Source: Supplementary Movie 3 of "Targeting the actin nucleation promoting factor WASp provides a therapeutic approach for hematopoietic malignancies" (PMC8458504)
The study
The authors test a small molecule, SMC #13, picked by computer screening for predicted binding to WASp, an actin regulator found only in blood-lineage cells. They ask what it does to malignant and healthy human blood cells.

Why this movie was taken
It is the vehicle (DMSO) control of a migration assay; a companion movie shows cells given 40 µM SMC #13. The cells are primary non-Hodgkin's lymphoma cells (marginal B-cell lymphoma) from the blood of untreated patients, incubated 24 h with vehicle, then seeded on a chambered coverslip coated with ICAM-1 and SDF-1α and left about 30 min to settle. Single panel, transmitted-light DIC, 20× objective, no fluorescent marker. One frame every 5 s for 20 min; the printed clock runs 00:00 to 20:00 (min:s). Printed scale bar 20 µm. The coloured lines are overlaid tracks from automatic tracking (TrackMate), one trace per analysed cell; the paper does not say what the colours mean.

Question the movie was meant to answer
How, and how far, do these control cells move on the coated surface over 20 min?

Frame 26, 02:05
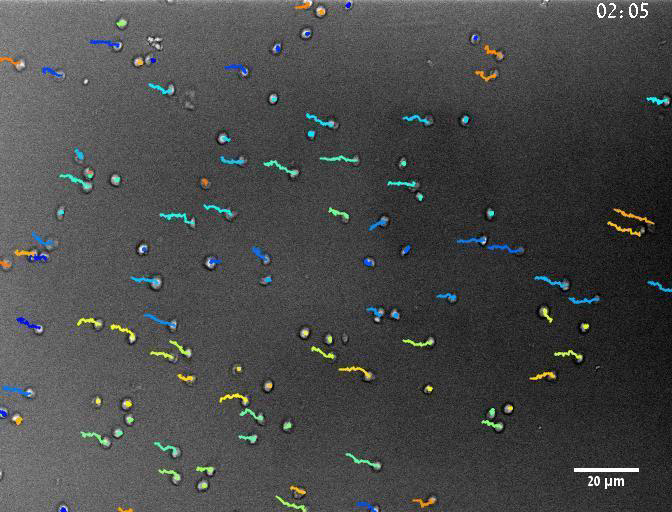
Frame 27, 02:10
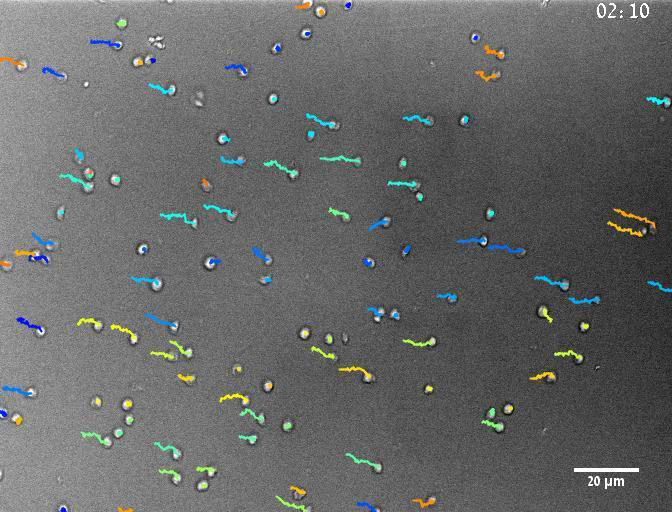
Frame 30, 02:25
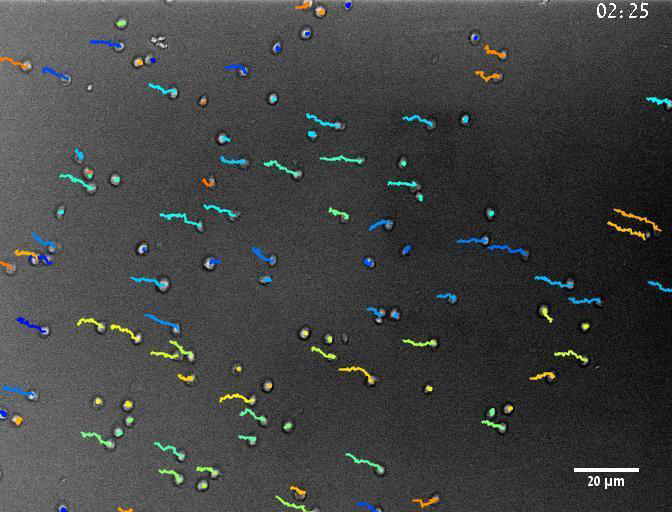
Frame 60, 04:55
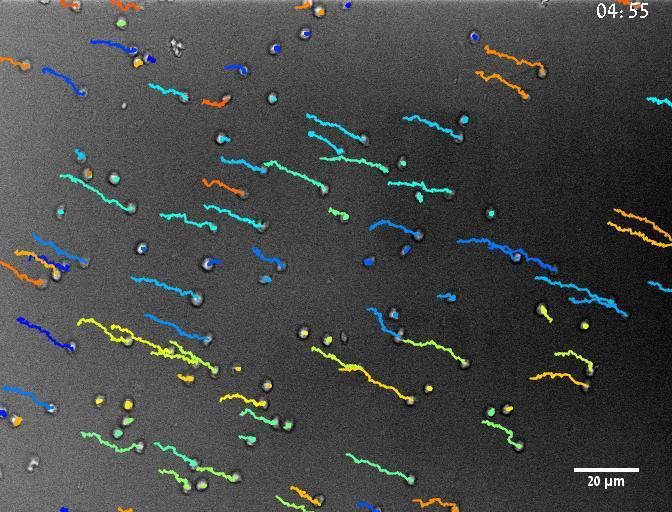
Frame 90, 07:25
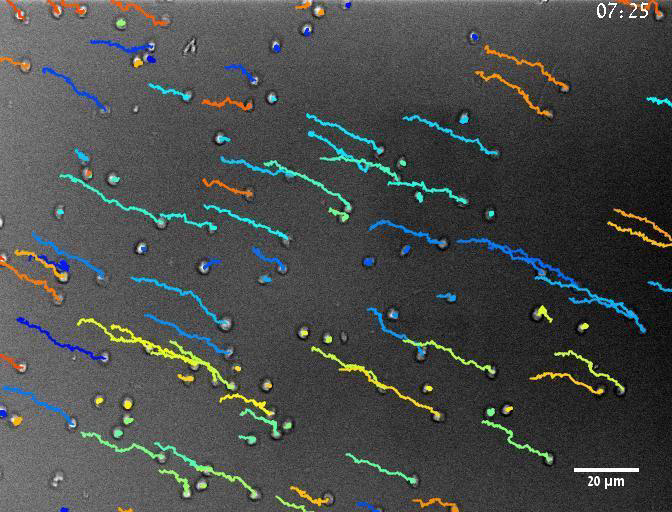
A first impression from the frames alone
Two cells on one lane turn at the same time, not at the same place. Seen: the rear cell retraces the leader's path for several minutes. Both then bend onto the steeper course at about 09:40-12:20, while several diameters apart, so the rear cell leaves the lane well before the leader's turning point. Widely separated travellers bend in the same period. Inference: a fixed SDF-1α or ICAM-1 pattern should turn cells at a place; a time-locked turn suggests a global cue, most simply a wandering current. A chemokine gradient that changes with time is not excluded. The control 'migration' tracks may therefore be largely transport.

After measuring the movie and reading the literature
Control cells turn together, probably with a current
In this control movie of lymphoma cells, moving cells all over the field swing from rightward to downward at about the same time, and the three floating cells I could check by eye drift the same way, so much of the "migration" is probably movement with a slowly turning liquid current.

What is missing comes first: no beads, fixed cells or sealed chamber were filmed, so passive transport cannot be proven here.

The observation holds. The rear cell of the pair follows the leader's lane to within about one diameter, then leaves it at 08:35-09:50 near x=545-554. The leader passed there near 04:50 heading about 30 degrees, and bends at 09:50-11:05, about 55 px further on. The turns overlap but are not exactly simultaneous; the rear cell leads by about a minute.

The pair is typical of this field. Over 409 track segments the mean heading goes from 14 degrees at 1 min to 34 at 7 min and 61 at 10 min, then stays at 60-68. Clock time predicts heading in held-out regions (R2 0.33), position does not in held-out times (0.03); much scatter remains individual. At the same place, the later segment is steeper in 92% of 116 pairs from before 6 and after 9 min; 8% go against. Stationary cells hold still, so the stage did not move.

The best pointer to a current is cells still suspended above the coverslip. All three that I verified by eye move with the settled cells of their time, and the two measured move 6-9 times faster: 10 degrees near 1 min, and 49 bending to about 69 near 9.5-10.5 min. Another comes into focus and nearly stops. The weak point is number: a single floating cell samples the turn. The automatic detector is noisy, and two of its five strict hits in this movie point the other way, unchecked.

Other movies: a shared direction is present in four of five opened, with too few movers in Movie 4. In Movie 5, 12 of 12 automatic fast objects move up and left like the cells, not eye-checked. In Movies 1 and 4 the fast objects were few and inconsistent. The synchronous turn is seen in Movie 3 only and in none of three others measured.

My reading is a slowly turning current (0.85). Whether cells are carried (0.65) or crawl downstream is untested, as is the current's cause. A few flat cells in the PBMC movies loop on their own, so some active crawling exists.

The paper calls the movement random. Fig. 3d shows five arcs bending the same way without comment. In the SMC #13 movie most cells are fixed, and the few movers go down and right too. Inference only: the displacement plot may partly measure how firmly cells hold on. The drug effect is not disproved.

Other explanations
1. Active crawling guided downstream by flow: about 0.2, not excluded; speed (6-12 px/min) and individual jitter fit. Against: abstracts report upstream movement of lymphocytes on ICAM-1 (not opened).
2. Chemokine gradient that changes with time: about 0.08. It does not by itself move suspended cells 6-9 times faster in the same direction, but only one such cell samples the turn.
3. Fixed ICAM-1/SDF-1alpha pattern or trail: about 0.02. Same place at different times gives different headings; position does not predict heading.
4. Stage or camera drift: excluded by stationary cells.
5. Tilted coverslip: about 0.02; would need the tilt to rotate.
6. Tracking or overlay artefact: unlikely for direction; cells sit at the line tips.

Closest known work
The only paper opened is the source, PMC8458504: same data; it plots the shared arc but not its timing, its dependence on clock time rather than place, or the floating cells. Those three points are what is left as new.
Abstracts or openings only, not opened: PMC5741619, marginal zone B cells migrate up shear flow on ICAM-1 (same ligand, related cell, opposite direction); PMC6527389 and PMC10651737, T cells and leukocytes move upstream on ICAM-1; PMC7231302, flow-free gradient chamber with Jurkat cells, and PMC3118187, a chemotaxis chamber. Three searches were made; one returned nothing relevant. Absence of a prior report is therefore weakly tested.

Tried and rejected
Common-mode test of movers split in halves at 30 s: nothing positive beyond the shuffled null in Movies 1, 2, 3 or 5 (Movie 2 x was -0.28, beyond the null but negative); no positive control, so uninformative. Light-blue pair (C, D): tracks merged, not used. Relaxed fast-object detector: mostly scattered hits on the dark right side. Frames 165-174 hit: a faint nearly fixed streak. Fast objects in Movies 1 and 4: 7 hits, too few and inconsistent. Settled-cell tracking from gray levels gave fragments, not whole tracks.

